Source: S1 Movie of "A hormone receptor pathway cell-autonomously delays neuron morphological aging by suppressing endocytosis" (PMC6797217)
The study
The authors use the PVD sensory neuron of the nematode Caenorhabditis elegans, which has a branched dendritic arbor, to ask how neuron shape is controlled during normal reproductive development and in the dauer diapause. Part of the work concerns TIAM-1, a putative Rac GEF and regulator of actin.

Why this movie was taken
It is the wild-type reference for live imaging of PVD dendrites, to be compared with tiam-1 mutant and TIAM-1 fragment overexpression animals. The worm is in reproductive development, at the stage studied for secondary and tertiary branches, and is immobilized in 5 mM levamisole. The paper says PVD shape is visualized with membrane-bound myr-GFP made in PVD; the frames are inverted grey, so fluorescence is dark. Single panel; each frame is a maximum projection of a confocal stack, one every 3 min for 3 h (61 frames), played at 2 frames per second. The caption gives ventral down, anterior left, but the worm is bent in the frame. The round dark spots are not identified by the paper. No scale bar or clock.

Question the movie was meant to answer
How do the branches of the PVD dendrite behave over time in a wild-type animal?

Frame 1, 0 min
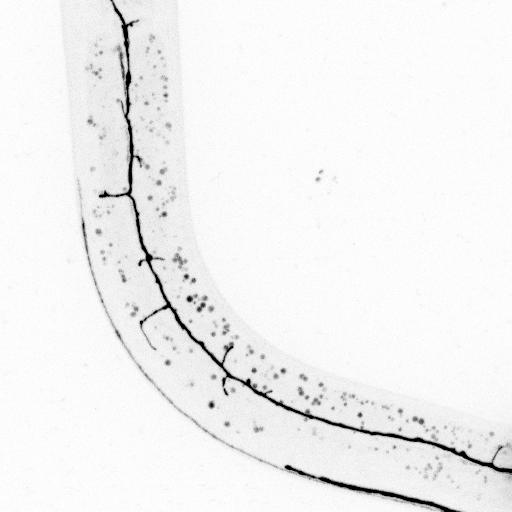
PVD is a sensory neuron whose dendrites line the epidermis, with its finest branches between epidermis and body-wall muscle. Its primary dendrite runs along the flank and sends secondary branches toward the dorsal and ventral muscle borders. There they turn to form tertiary branches along the body axis, from which quaternaries later arise. From other work, the PVD receptor DMA-1 reads epidermal SAX-7 and MNR-1 with muscle-derived LECT-2 (PMC5079751). With its partner HPO-30 it recruits TIAM-1 and the WAVE complex to drive actin and branch outgrowth (PMC6370339, PMC8290545). This wild-type reference asks how branches behave when that machinery is intact.

The arbor is now at an early stage. The primary dendrite already spans the field as a thick, continuous, slightly beaded process, but its side branches are sparse, unequal and mostly short, on both dorsal and ventral sides. One ventral secondary in the bend has turned sharply into a thin process along the body, probably a young tertiary; another, farther anterior, ends in a small knob or fork. No menorah is complete. The strong process along the ventral edge, ending abruptly, is probably PVD's axon in the ventral cord, though the label alone cannot prove this. The cell body is not evident here. The scattered round spots could be autofluorescent gut granules. One frame cannot show which stubs are growing or retracting.

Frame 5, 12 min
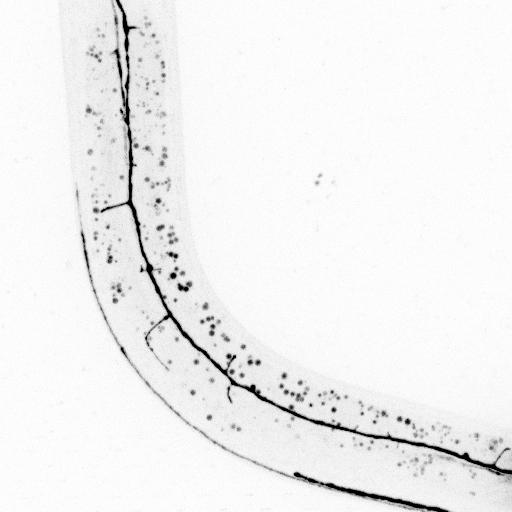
PVD is growing and pruning at once: one branch lengthens while several short ones shrink. The young tertiary in the bend extends along the body, adding roughly a third to its length, nearly all in the first 6 minutes, and then holds. Its thin, straight tip fits exploratory growth, probably actin-driven along epidermal cues, though actin is not labelled here.

Elsewhere PVD withdraws side processes. A short dorsal spur anterior to the bend shrinks to a nub, a fine dorsal spike just posterior to the bend disappears, and the stubs at the large bead shorten. The anterior ventral secondary keeps its length but loses its knobbed or forked tip. The primary dendrite stays intact, so this looks like local trial and error rather than degeneration.

A strand beside the anterior primary becomes clearer, through growth or a slight roll of the worm. The round spots slide relative to the dendrite, which supports their lying in another tissue, such as gut.

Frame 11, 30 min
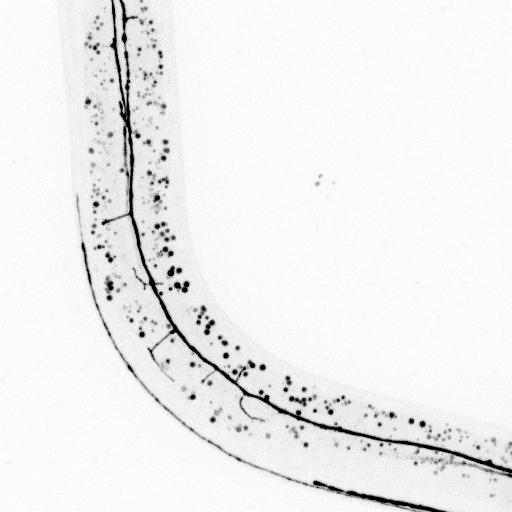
PVD has shifted toward outgrowth, and it is extending several ventral branches at independent sites. Posterior to the bend, a short ventral stub lengthens steadily to roughly double, first ventrally and then curving posteriorly along the body. It may be a secondary turning into its tertiary path, probably guided by epidermal cues, though neither cues nor actin are labelled. Just anterior to it, PVD starts a new thin ventral branch, first evident around 24 min.

At the large bead, the ventral stub that had been shrinking regrows from about 24 min into a thin, hooked process, so that retraction was not final. The bead becomes smaller as this happens. In other PVD imaging, actin-dependent swellings mark sites where branches start (PMC8290545), so the bead may be such a site, but a change in focus could also shrink it.

The older tertiary in the bend goes the other way: after 15 min it loses about a sixth of its length, even as a small nub appears on the anterior side of its corner at 27–30 min. Growth is therefore controlled locally rather than across the whole arbor.

The strand beside the anterior primary now separates along much of its length, which favours body roll over growth, possibly exposing the opposite PVD.

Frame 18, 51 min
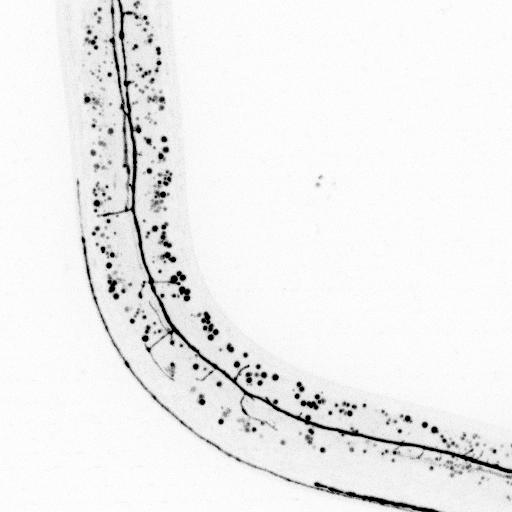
PVD keeps sampling territory by adding branches at some sites while withdrawing them at others. Its fastest growth is at the base of the secondary that carries the older tertiary: a short, fine process is present there by 36 min, changes little to 45 min, and then more than doubles by 51 min, running anteriorly close beside the primary dendrite. Starting at an existing branch point may reflect a local pool of actin regulators, though none is labelled here. At the other end of this secondary, the nub on its corner becomes a short anterior prong, longest at 36–39 min and then smaller, so its first attempt at a second arm stalls.

At the large bead, the hooked ventral process regrown earlier collapses to a short fork by about 42 min, then a knobbed process points posteriorly by 48–51 min. On the dorsal side of the same bead, a short stub lengthens from about 33 min and persists, so neighbouring branches have separate fates. The small ventral branch between the two larger ones carries a bent tip from 36–39 to 48 min, then partly loses it, so turning does not guarantee stability.

The posterior curved branch lengthens modestly along the body, while the older tertiary holds its length, perhaps better anchored.

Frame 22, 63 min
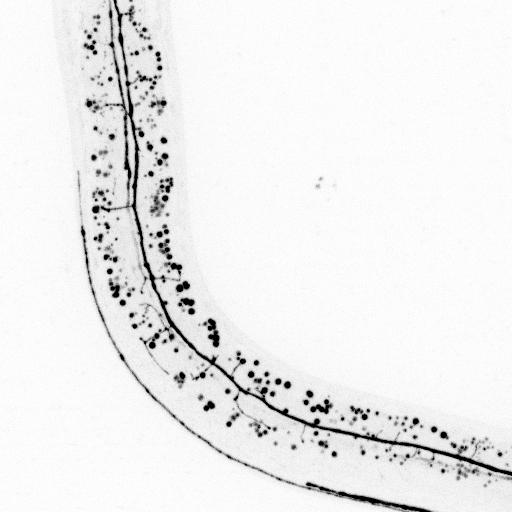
PVD is now adding side branches along much of the primary dendrite faster than it withdraws them. Anteriorly, a stub at 57 min, arising from a swelling on the paired strands, becomes a thin, beaded ventral process by 60 min and persists at 63. Its stepwise appearance favours rapid outgrowth, but it arises where the two strands overlap, so body roll could have exposed part of it, and it may belong to the opposite PVD. A short dorsal process nearby also becomes clearer from about 57 min. Behind the curved posterior branch, PVD puts out a fine ventral sprout by 60 min, and a dorsal spur appears opposite the small ventral branch.

The dorsal process at the large bead shows a right-angled tip at 63 min, possibly the start of a tertiary, though sliding spots may have uncovered it. The anteriorly directed process from the older secondary bows away from the primary and hooks ventrally by 60–63 min, consistent with a still-exploring tip. The curved posterior branch roughly holds its length, so an earlier branch can pause while new ones start.

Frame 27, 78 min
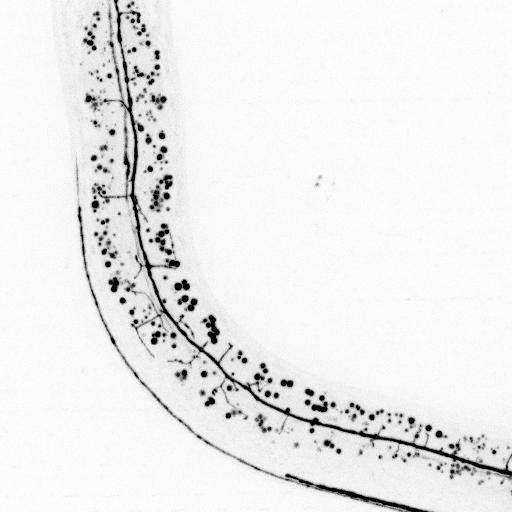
PVD is now turning dorsal side branches into longitudinal ones. At the large bead, the dorsal process whose right-angled tip was tentative at 63 min keeps that turn and by 75–78 min sends a thin process anteriorly along the body. This supports a young dorsal tertiary, probably turning where it meets epidermal guidance cues, which are unlabelled here.

Other dorsal sites are active but less settled. Opposite the small ventral branch, the dorsal spur sends a fine process anteriorly by 69–72 min, then withdraws it to a plain spur by 78. Just behind the older secondary, PVD starts a new dorsal process at 69–72 min, which by 75–78 carries one short prong and one longer, posteriorly directed one. A sprout also emerges opposite the anterior ventral secondary at 75–78 min, angling posteriorly. The next dorsal branch behind the bend lengthens and straightens.

Ventrally, the small branch that had lost its tip regrows from about 69 min into a long, jagged process toward the older tertiary. That tertiary shortens slightly, leaving a narrow gap between their tips. In other work, sister PVD branches retract after contact (PMC6605669); contact is not visible here, so self-avoidance is only a possibility.

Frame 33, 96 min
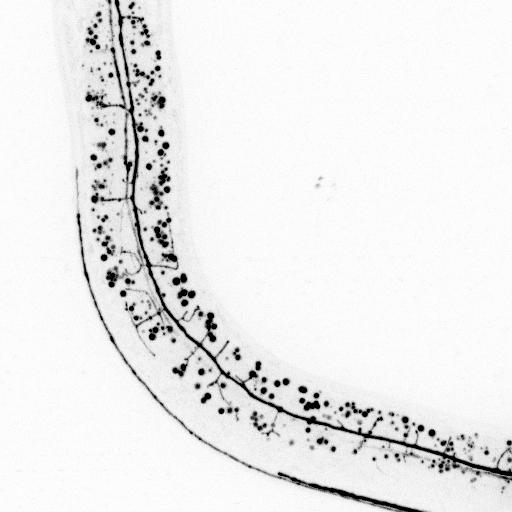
PVD is starting to convert single-ended ventral branches into T shapes, the basic plan of a menorah. The sprout behind the curved posterior branch lengthens and by 90–96 min ends in a small fork spread along the body. The older secondary re-extends a fine anterior process at its corner, clear from about 84–87 min and longer than its earlier short prong, opposite its stable posterior tertiary. At the large bead, the ventral process rebuilds from about 87 min into a broad arc, while the dorsal tertiary persists. Farther posterior, thin processes lengthen on both sides of the primary.

Pruning continues. The small ventral branch keeps its long longitudinal tip to 84 min, then withdraws it step by step, leaving a short prong at 87–93 and essentially a straight ventral shaft at 96. Its retraction, while the older tertiary holds, fits self-avoidance, but no contact was seen and ordinary instability could explain it. The dorsal sprout opposite the anterior ventral secondary also shortens. Probably, branches that engage epidermal cues persist while others collapse; neither cues nor actin are labelled here.

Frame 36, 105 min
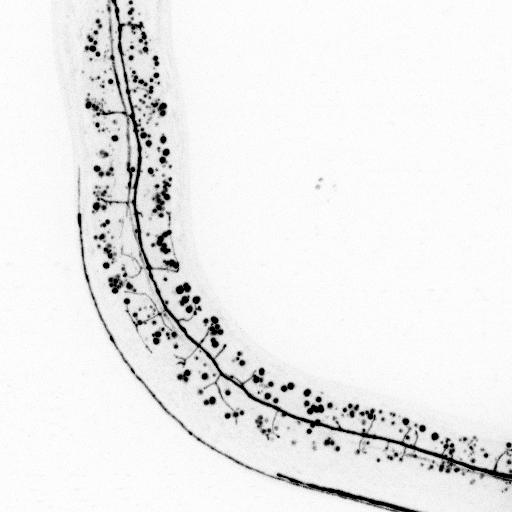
PVD rebuilds a branch it had just cut back: the small ventral branch, reduced to a nearly plain shaft at 96 min, already carries a short anterior prong at 99, extends it at 102, and at 105 bears a clear fork spread along the body. Retraction therefore stopped at the shaft, leaving a base from which new growth restarted within about 3 min. Splitting at about the depth where its neighbour turned fits a localized guidance cue, probably acting through actin, though neither is labelled. It also means any repulsion from the older tertiary was at most temporary; that tertiary nearly holds its length.

The curved posterior branch extends modestly, including its anterior side process. Dorsally, the hooked process behind the large bead loses its jagged bend and becomes a smooth curve, showing that its tip is still unsettled. Meanwhile, the dorsal tertiary, the ventral arc and the two-armed older secondary persist, so PVD is retaining its longitudinal arms while remodelling less settled tips.

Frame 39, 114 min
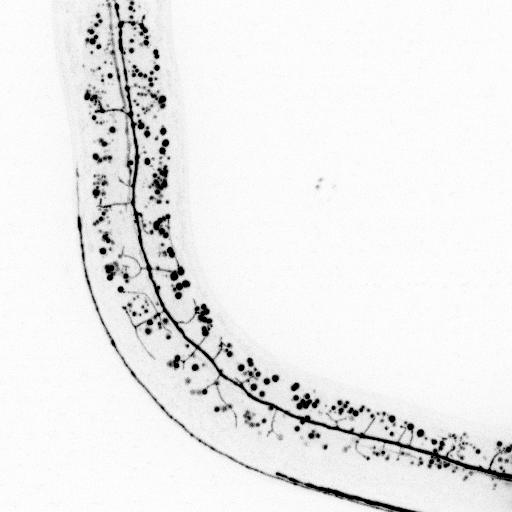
PVD concentrates growth on its dorsal side while keeping most ventral arms. The dorsal branch behind the large bead, recently smoothed into a curve, lengthens steadily from 108 min and ends in a thin, anteriorly pointing tip. A dorsal spur farther behind it, past the bend, changes from a straight spike to a bent tip by 108–111 min, then reaches farther dorsally and appears to fork by 114. Bending as they approach the dorsal territory resembles the step that began the first dorsal tertiary, so these branches are probably testing similar epidermal cues, though the spots hide part of the second tip.

Ventrally, the older tertiary changes too little to separate from the body shift at 114 min, so its long pause continues. A posterior ventral process lengthens and curves along the body. By contrast, the small ventral branch's fork looks reduced by 111 min, and a fine strand anterior to the arc fades, through retraction or slight body roll. PVD thus still revises new forks while its established dorsal tertiary persists.

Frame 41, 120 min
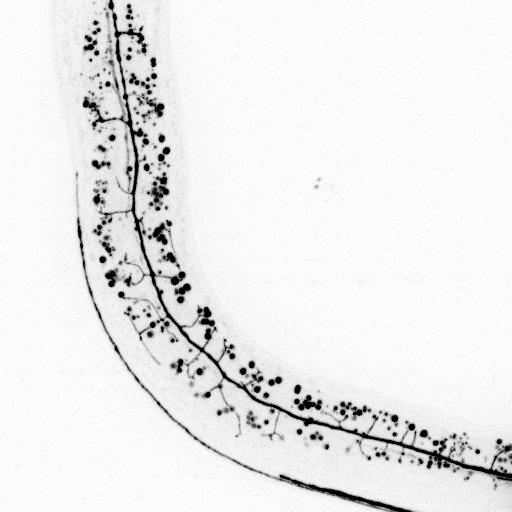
PVD is growing mainly at the ends of branches it already has, pushing several toward the T shape of a menorah. Just anterior to the anterior ventral secondary, a short ventral stub roughly doubles over both 3-min steps and curves anteriorly. It stops short of the level where its neighbours turn, so it may still be exploratory.

At the large bead, the dorsal tertiary can now be followed farther anteriorly, probably through extension, although sliding spots may have uncovered part of it. The ventral arc's anterior tip splits into fine prongs by 120 min. The fork behind the curved posterior branch spreads wider along the body, and the curved branch itself reaches slightly farther ventrally, with a small split at its tip. The small ventral branch regains a hooked posterior arm, so its earlier loss was again reversible.

The fine dorsal process beside the anterior ventral secondary shortens, while the older tertiary nearly holds. Growth thus still coexists with local pruning, probably reflecting actin turnover at individual tips, which is not labelled here.

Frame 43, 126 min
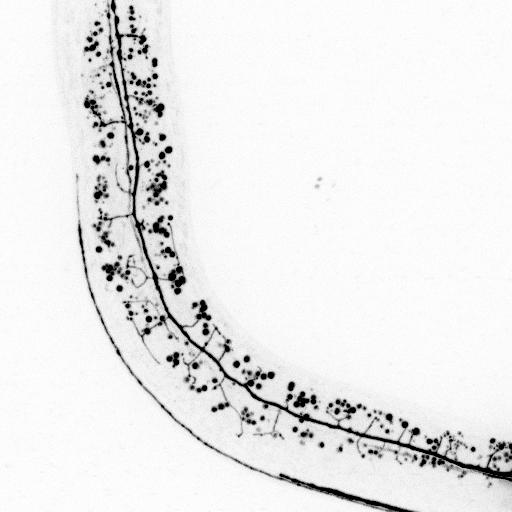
PVD is extending longitudinal arms from existing forks, so neighbouring young menorahs are narrowing the spaces between them. The fork behind the curved posterior branch grows mostly on one side: by 126 min its anterior arm has become a long, thin process aimed at the curved branch's tip, with a gap about as wide as the arm itself still open. In other PVD work, facing tertiaries retract after they touch (PMC6605669); these two have not met. Farther anterior, the small ventral branch carries its posterior arm into a long, hooked process.

A closer approach occurs dorsally. The second dorsal branch behind the large bead, nearly a simple shaft at 123 min, carries a posterior arm at 126 that reaches close to the next dorsal spur, whose own fork now looks reduced. This could be branch turning followed by repulsion, but overlap in the projection prevents a firm call.

The short anterior ventral process keeps extending anteriorly, while the ventral arc's tip changes from prongs to an angular hook. The older tertiary holds. The strand beside the anterior primary separates again, which fits body roll rather than new growth.

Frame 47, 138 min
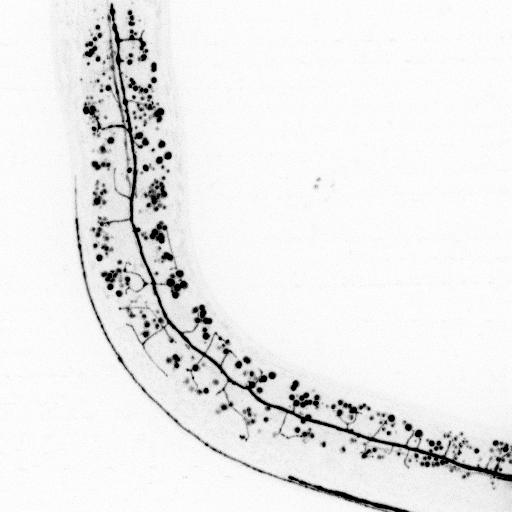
PVD swaps growth from one side of a young fork to the other while lengthening an older arm. Behind the curved posterior branch, the fork's anterior arm is cut to about half by 129 min and stays short, while its posterior arm roughly doubles by 132; the curved branch keeps its shaft and hooked tip. Contact-triggered repulsion, known between sister PVD branches (PMC6605669), is not supported here: the arm pulled back with a wide gap still open, unless a touch fell between frames. Ordinary tip instability is the simpler reading. Dorsally, the second branch keeps its posterior arm close to the next spur throughout, so proximity alone does not force withdrawal.

The older tertiary leaves its long near-pause and grows by nearly a fifth, mostly between 126 and 135 min, with a straight, smooth tip. Its anterior counterpart persists, so this T is being consolidated.

At the large bead, the ventral arc loses much of its anterior hook by 135–138 min, as its branch point thickens into a small triangle. Similar swellings mark sites of actin assembly in other PVD imaging (PMC8290545), though actin is not labelled here. The dorsal tertiary on the same bead persists.

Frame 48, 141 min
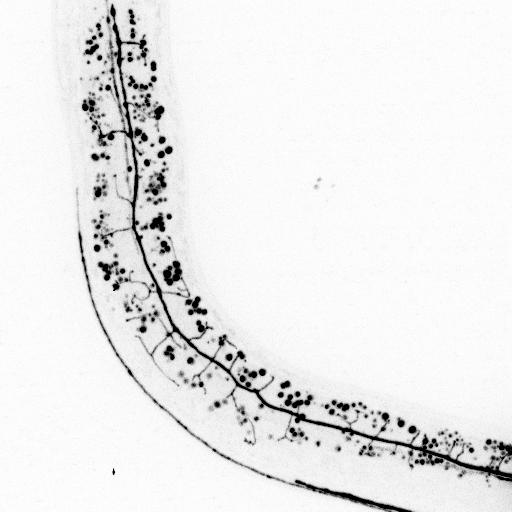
Most of the apparent remodelling in this interval is the animal moving. The spots slide anteriorly while PVD and its branches shift the other way, again favouring their lying in deeper tissue such as gut. This uncovers the dorsal side at the large bead, where PVD's secondary can now be followed into a sharp turn and on into the anterior tertiary. That confirms the arm as one continuous branch, with a small prong near the corner that may be new or just unmasked. The multi-pronged dorsal tip just behind the older secondary and the knobbed spur farther posterior carry the same uncertainty.

Among changes that look like PVD's own, the curved posterior branch ends in a clearer hook, while the older tertiary holds the length it has just gained. The ventral arc keeps both arms while its triangular base thins, so the swelling there was short-lived, although a change in tension or tilt could also flatten it.

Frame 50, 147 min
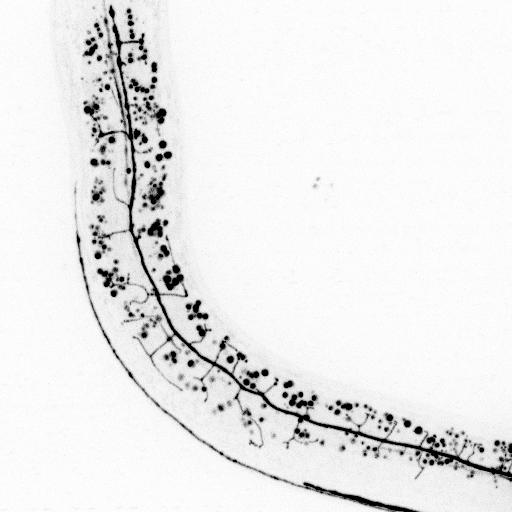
PVD is consolidating its T-shaped branches while still trimming loose tips. At the large bead, the small prong beside the corner of the dorsal secondary is gone by 144 min, leaving a clean right angle into the anterior tertiary by 147. The prong was therefore probably a brief side filopodium, while the arm beyond it persists. The hooked dorsal spur farther posterior straightens to a simple shaft with a knobbed tip, so it has not yet kept a longitudinal turn. Between them, the second dorsal branch does keep its turn, with a thin posterior arm reaching almost to the next spur.

Ventrally, the older tertiary lengthens again, by roughly a tenth, and the short anterior ventral process extends farther along the body. The fork behind the curved posterior branch lengthens its posterior arm further, away from its neighbour, while that neighbour's tip hooks farther anteriorly. Growth away from occupied territory fits self-avoidance but does not prove it. Still farther posterior, a ventral process lengthens and looks forked, though sliding spots may have uncovered part of it.

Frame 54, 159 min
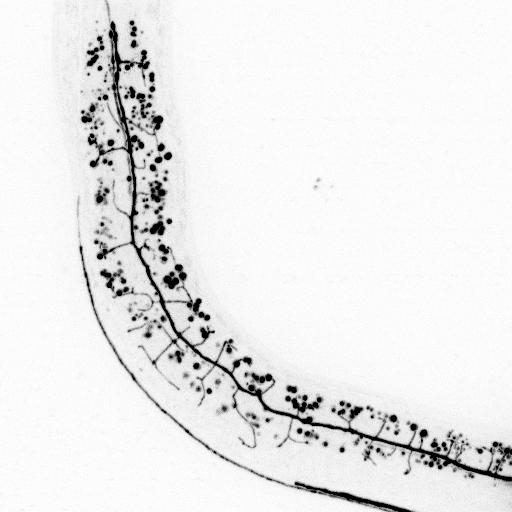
PVD mostly holds its T-shaped branches and revises their tips, until the animal itself shortens around the bend by 159 min. Tissue on both sides is drawn toward the bend, and PVD's primary dendrite looks wavier, probably because muscle contraction slackens it. The older tertiary, steady through 156 min, is then about a fifth shorter. The adjoining primary shortens by only about a tenth, so compression explains part of this and some retraction is possible.

Some remodelling goes beyond this shift. Opposite the older secondary, PVD starts a fine dorsal spur: absent at 153 min, it is a short stub at 156 and clearly longer at 159. The most anterior ventral secondary in view acquires a short posterior prong by 153–156 min, opposite its anterior arm, and keeps it. The curved posterior branch carries its hook farther anteriorly, while the dorsal spur that had straightened is bent again, so a lost turn can be retried.

Farther anterior, a thin dorsal process among the spots is clearest at 159, where it can be followed into a posteriorly directed arm. Body roll probably exposed it, since the paired strands draw together at the same moment.

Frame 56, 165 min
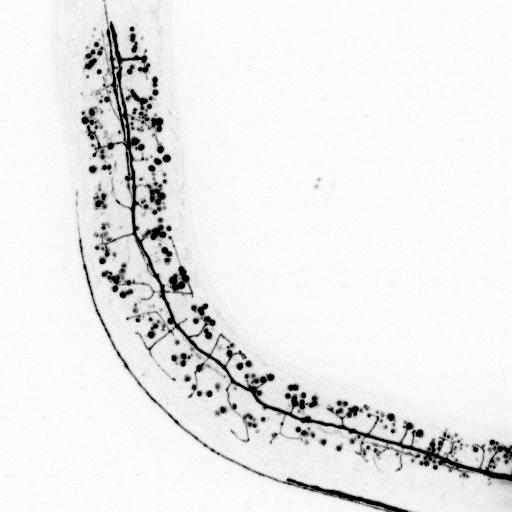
PVD keeps its layout while the animal partly relaxes and rolls, so most of this interval is tissue movement. By 165 min the primary dendrite straightens behind the bend and the older tertiary regains about a third of the length it lost at 159. Compression therefore explains part of that loss, but some retraction remains possible. The anterior strands also separate again, and a faint double of the primary at 165 fits movement during the stack.

Beneath this, PVD keeps its longitudinal arms. The dorsal tertiary at the large bead retains its right-angled corner as the spots slide away, and the posterior fork and hooked curved branch hold their shapes. The fine dorsal spur opposite the older secondary persists through 162 and 165, so it was a real process. The dorsal branch behind it, whose multi-pronged tip stood out at 159, now looks like a simple curve, through pruning or masking by spots. The next dorsal branch again shows the sharp corner and posterior arm it made at 126 min. Having lasted some 40 min, with spots hiding it at times, this is a better candidate for a second dorsal tertiary.

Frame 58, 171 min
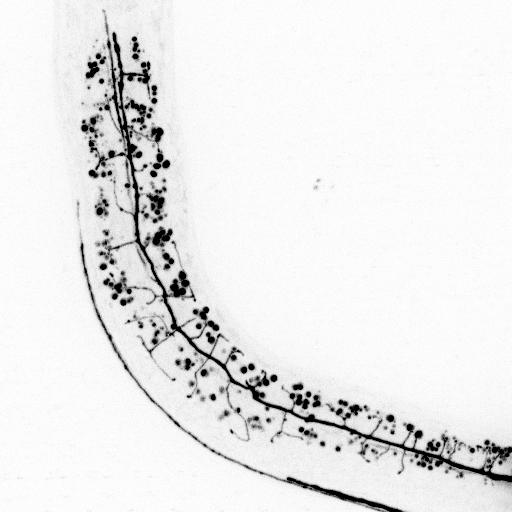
PVD mostly holds the arbor it has built, including its longitudinal arms, while the animal shortens again. The layout barely changes to 168 min. By 171 the anterior flank is drawn toward the bend and the paired anterior strands separate further, which fits a muscle contraction with slight roll. The older tertiary shortens by about a tenth with the body but keeps its anterior partner. The posterior fork, the hooked curved branch and the dorsal tertiary at the large bead also persist.

Small changes at branch ends go beyond this shift. The young dorsal spur opposite the older secondary keeps growing and by 171 is about half as long again as at 165, even as the body shortens. The most anterior ventral secondary lengthens its posterior prong, strengthening its T, and the short ventral process behind it may extend slightly toward it.

The posterior arm on the far-anterior dorsal process is clear again at 171, but it was already visible before this interval, so that process has kept its T. A fine dorsal process near the posterior fork also becomes clearer, and sliding spots may simply have uncovered it.

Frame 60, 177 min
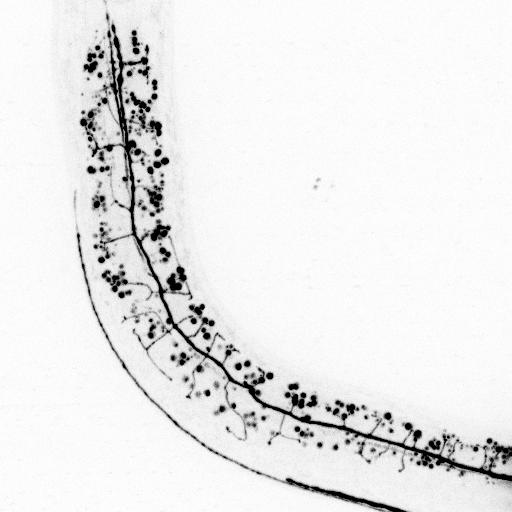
PVD is mostly holding its arbor while the animal lengthens again. The anterior flank slides away from the bend and the paired anterior strands draw back together, undoing the shift at 171 min and fitting muscle relaxation with slight roll. Faint doubles of the primary at 174 are movement during the stack, not new branches.

The older secondary keeps both arms, as do the posterior fork and the most anterior ventral secondary. The hooked curved branch and the right-angled dorsal tertiary also survive the change in body length, so these arms are probably well anchored to their substrate, though attachment is not labelled.

Change is confined to loose ends. The young dorsal spur opposite the older secondary holds the length it has gained. The short ventral process behind the most anterior secondary gains a sharper corner with a tiny knob at 177, possibly a new side branch but seen in only one frame. The fine dorsal process near the posterior fork persists at 174 but is no longer evident at 177, through retraction or masking by sliding spots.

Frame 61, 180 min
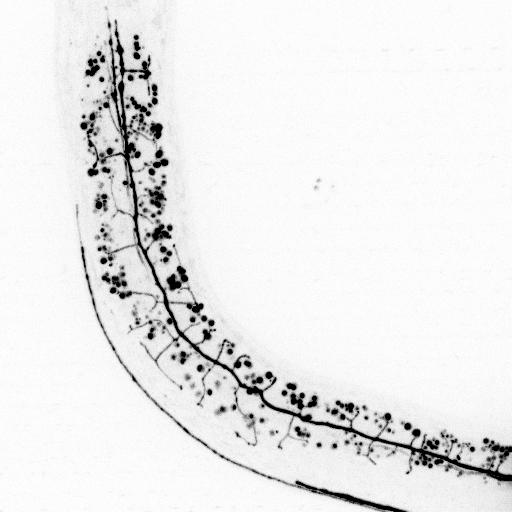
PVD ends the three hours still revising loose tips on an arbor whose longitudinal arms mostly persist. The animal shifts again: the primary dendrite and its branches slide posteriorly relative to many spots while the paired anterior strands separate, so much of the apparent change is movement or slight roll.

The short ventral process behind the most anterior secondary now carries a short posterior prong where only a knob appeared at 177 min. That supports a real new side branch and brings this process toward a T. The dorsal spur opposite the older secondary, first seen as a stub at 156 min, is now more than twice that length, a branch followed from its start. The older secondary keeps both arms, and the hooked curved branch and right-angled dorsal tertiary also persist. Dorsal hooks behind the bend stand out more, but shifting spots may have unmasked them.

Across the movie, wild-type PVD grows by repeated extension and withdrawal, with selected arms retained. Selective stabilization of actin-driven growth by epidermal cues probably explains this, although neither is labelled and the tiam-1 comparison is needed to test TIAM-1's role.

